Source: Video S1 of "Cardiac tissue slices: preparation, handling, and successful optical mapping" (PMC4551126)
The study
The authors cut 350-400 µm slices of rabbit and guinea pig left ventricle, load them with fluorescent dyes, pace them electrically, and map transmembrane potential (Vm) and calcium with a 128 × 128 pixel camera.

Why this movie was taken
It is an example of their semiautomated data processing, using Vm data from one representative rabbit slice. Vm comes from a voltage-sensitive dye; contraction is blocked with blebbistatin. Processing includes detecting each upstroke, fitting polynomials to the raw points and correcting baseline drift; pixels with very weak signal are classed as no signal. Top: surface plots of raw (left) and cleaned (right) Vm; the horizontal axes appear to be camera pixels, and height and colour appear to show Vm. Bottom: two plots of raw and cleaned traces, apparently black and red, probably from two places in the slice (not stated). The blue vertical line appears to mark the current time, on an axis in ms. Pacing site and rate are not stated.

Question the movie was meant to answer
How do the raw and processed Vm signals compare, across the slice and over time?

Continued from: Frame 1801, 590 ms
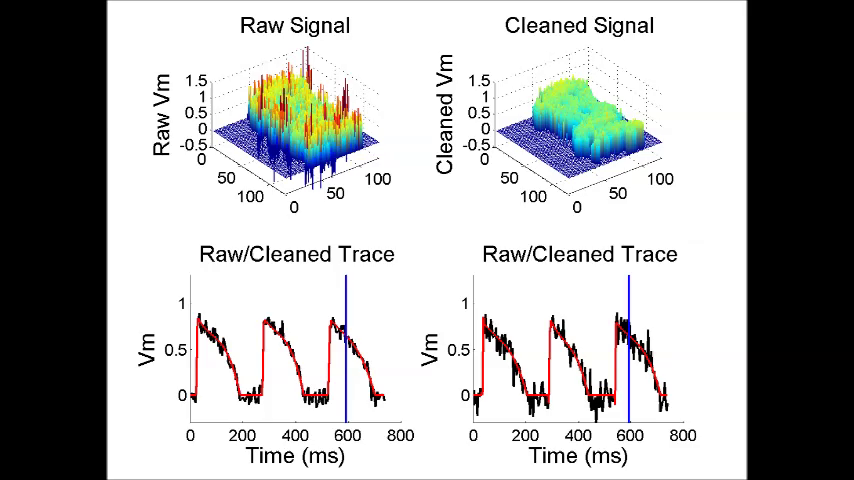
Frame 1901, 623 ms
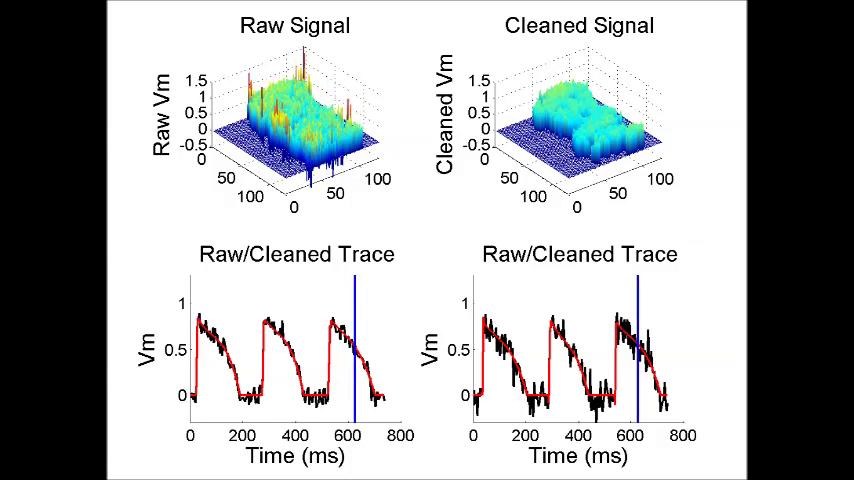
The myocytes are sinking through the later plateau of the third beat, with net outward current probably growing as L-type calcium current inactivates and delayed-rectifier current builds. Fitted Vm falls from about 0.65 to just above 0.5 at the first site and to roughly 0.55 at the second. This small lead fits the second site's 10-12 ms later upstroke, without needing a different action potential shape. About 100 ms after its upstroke, the first site is near the level it held at the same stage of beat one, so the plateau is repeating closely.

The whole retained slice declines smoothly, with the middle below both ends, and no region is re-excited.

Raw Vm sinks in the same pattern beneath its noise. The spikes keep their two-frame alternation: they are tall across many pixels at 607 and 618 ms and low at 596, 612 and 623 ms, reversing about every 2 ms while the tissue decays steadily. No membrane current would alternate in step across the slice at that rate. This strengthens the shared-noise reading, and the fit removes these swings while keeping the decline.

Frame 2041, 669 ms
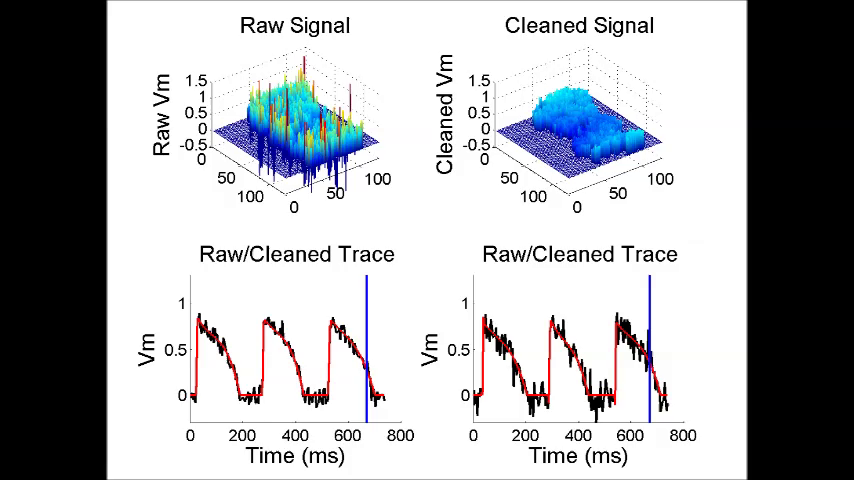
The myocytes are passing from plateau into faster repolarisation for the third time, probably as delayed-rectifier potassium current outweighs the waning L-type calcium current and inward-rectifier current starts to add to it. Fitted Vm falls from just above 0.5 to about 0.27 at the first site and from roughly 0.55 to 0.36 at the second, so the later-firing site still trails. By 662-669 ms the first-excited middle has become a clear valley between the two ends, repeating the recovery order of both earlier beats.

The second site's raw trace jumps briefly to about 0.7 near 663 ms. An early afterdepolarisation could look similar, but the surrounding cleaned tissue keeps falling, so noise is likelier.

Raw Vm shows the same valley less clearly beneath its spikes. These still alternate from one camera frame to the next, with no sustained flare, while the tissue between them repolarises steadily, and cleaning suppresses them.

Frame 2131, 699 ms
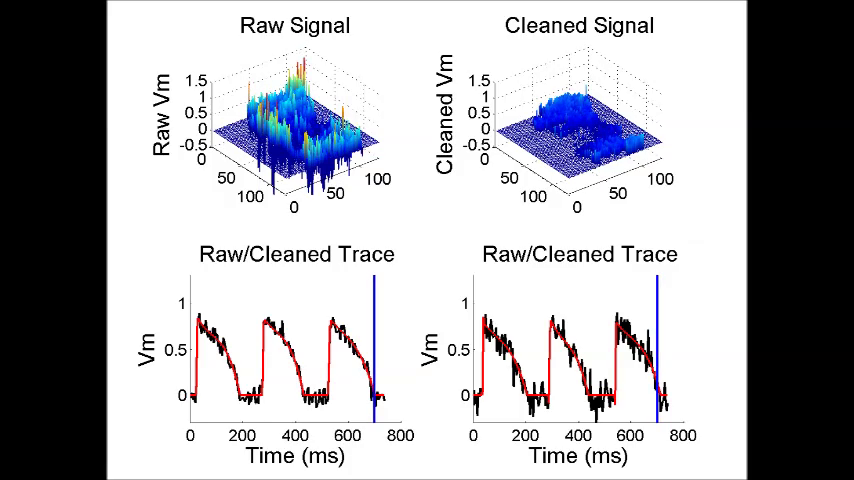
The myocytes are completing the steepest part of their third repolarisation, probably as growing inward-rectifier current reinforces the delayed rectifiers. Fitted Vm at the first site falls from about 0.27 to rest by roughly 700 ms, while the later-firing second site is still slightly depolarised (roughly 0.1). The middle of the slice again recovers first, sinking to baseline between a wide dome at the broad end and a narrower remnant at the late corner, whose edge is the more depolarised.

Recovery comes later in this cycle than in beat two. The slice reaches the same stage about 260 ms after beat two did, against about 243 ms between beats one and two, although the upstrokes stay about 252 ms apart. The raw map shows the same difference, so fitting alone did not create it. That long-short-long sequence suggests mild alternans across the slice, perhaps through beat-to-beat calcium cycling, but three beats cannot establish it and baseline drift could contribute.

Raw Vm shows the central valley more clearly from 679 ms, so this recovery is real. Its tall spikes at one margin of the broad end come and go with alternate camera frames while neighbouring tissue repolarises, which fits weak-signal noise.

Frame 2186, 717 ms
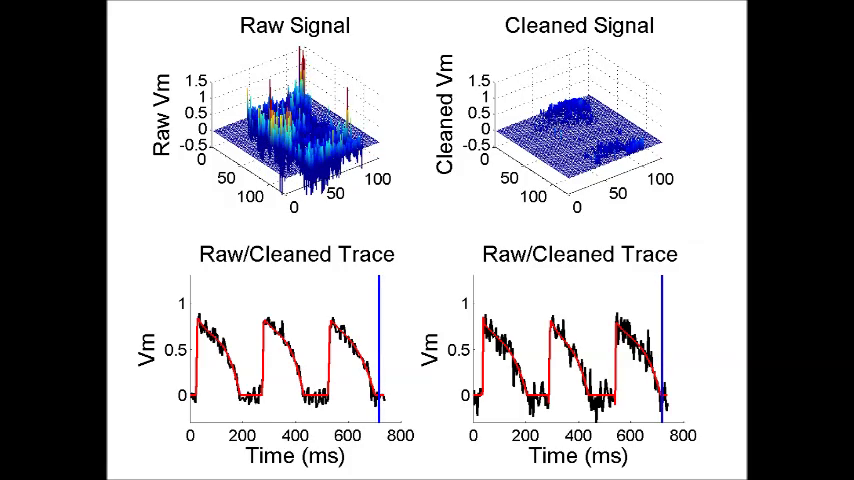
The slice is finishing its third repolarisation at the two ends, while the middle, excited first, is already in diastole. The second trace site's fit reaches rest at about 710 ms, so both sites are probably now held there by inward-rectifier potassium current as their sodium channels recover. The broad-end dome and the late-corner remnant sink and fragment without spreading back into the middle, so that recovered tissue is not re-excited.

These remnants cover about the same area as beat two's did 260 ms earlier, some 8 ms later in the cycle than then. That extends the long-short-long pattern to the last cells to recover, although three beats still leave alternans unproven.

The raw spikes at the broad end's margin almost vanish at 702 ms and return at 708 and 717 ms, following the same frame-to-frame alternation. Such reversals, against smoothly decaying tissue, fit noise better than lingering depolarisation.

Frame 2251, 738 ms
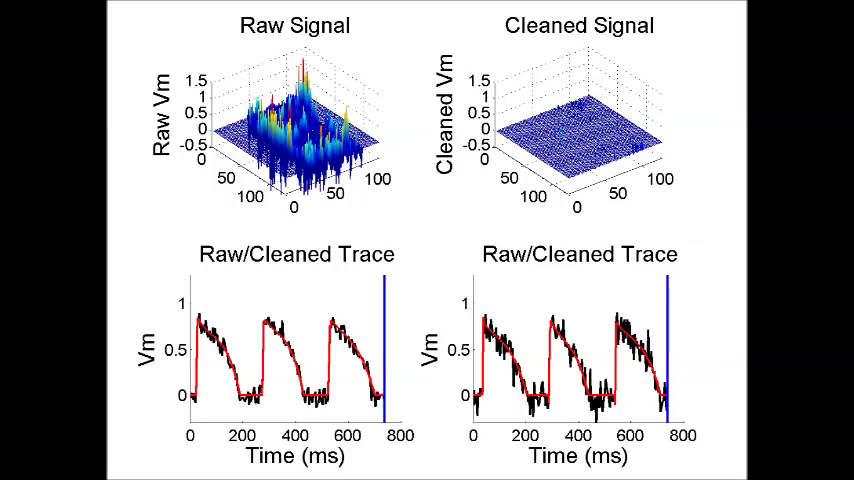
The slice is completing its third recovery: the broad end is almost at rest by about 731-734 ms, and only a few faint pixels remain, mainly at the two ends, by 738 ms. Cells excited last therefore recover last on all three beats, and the middle, already in diastole, is not re-excited. Inward-rectifier current probably holds the myocytes at rest while sodium channels regain availability for a fourth upstroke, which regular pacing would start near 765-770 ms, after the recording ends.

Only trace remnants are left near 231, 478 and 735 ms, so beat two ended about 5 ms early in its cycle and beat three about 5 ms late. The long-short-long pattern thus holds to the end of recovery, but it is small and rests on three beats.

The raw spikes at 738 ms are another strong frame of the alternation and bring no new upstroke, as expected of noise. Overall, cleaning preserved the order of activation and recovery, but it omitted some excited weak-signal tissue and left the exact endpoint of repolarisation dependent on the fit.

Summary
The rabbit ventricular myocytes in this slice act as a coupled sheet: a local stimulus, presumably pacing, starts a wave that gap junctions probably carry from cell to cell. Three waves arise about 252 ms apart from the same place in the middle of the slice, with a focus visible by about 13, 266 and 516 ms. The first trace site fires near 23, 274 and 526 ms and the second 10-12 ms later. The late corner fires last, by about 75, 325 and 575 ms.

Each action potential has a rapid upstroke, a sagging plateau and accelerating repolarisation, lasting roughly 150-175 ms. In ventricular myocytes generally, sodium, L-type calcium and potassium currents drive these phases; the movie shows only Vm. The middle recovers first and the ends last, with only traces left near 231, 478 and 735 ms, as expected if activation order largely sets recovery order. No block or re-excitation appears in retained tissue.

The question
The movie answers this clearly for a visual comparison, but only partly for accuracy. Raw and cleaned Vm share the same activation order (12-78, 266-325 and 516-575 ms) and middle-first recovery (192, 399-435 and 669-699 ms). Cleaning removes baseline scatter and marginal spikes, most plainly at 0 and 738 ms, when raw Vm is spiky although the tissue is essentially at rest. Many of these spikes are tall on every other camera frame, about 2 ms apart, throughout the recording, which points to a shared instrument source rather than to the cells. Cleaning also omits some excited weak-signal tissue at the notch (353 and 553 ms), forces a flat baseline, adds small apparent undershoots and influences the repolarisation endpoint. No error measure or independent Vm recording is shown, so the fitted durations cannot be validated here.

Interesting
1. The wave lengthens across the slice's short axis before broadening toward the ends (28-30, 282 and 531 ms), travelling roughly twice as fast in camera pixels across that axis. Fibres may run that way, giving faster conduction along them. Confidence is moderate, because an elongated stimulus or uneven tissue could look similar. Pacing from several sites and then staining fibres and connexin-43 would test it.

2. The corner fires about 50 ms after the first site on every beat. It is no farther from the origin than the remote parts of the broad end, which fire 15-20 ms sooner, so distance alone does not explain it. Weak coupling, conduction across fibres or cut damage could. The delay itself is fairly certain, its cause is not. Calibrated conduction maps, pacing beside the corner and viability staining would separate these explanations.

3. Action potentials look long-short-long at both trace sites and across the slice. Recovery reaches the same stage about 243 ms and then 260 ms after the previous beat, although upstrokes stay about 252 ms apart, and raw Vm agrees. This could be mild alternans linked to calcium cycling. In intact rabbit hearts, action potential alternans was very small at a 220 ms pacing interval unless calcium reuptake was inhibited (PMC8144333). Confidence is moderate in the difference, with possible baseline drift, and low in alternans, with three beats. Longer recordings at several rates, with simultaneous calcium mapping and durations measured at 50% and 80% repolarisation, would test it.

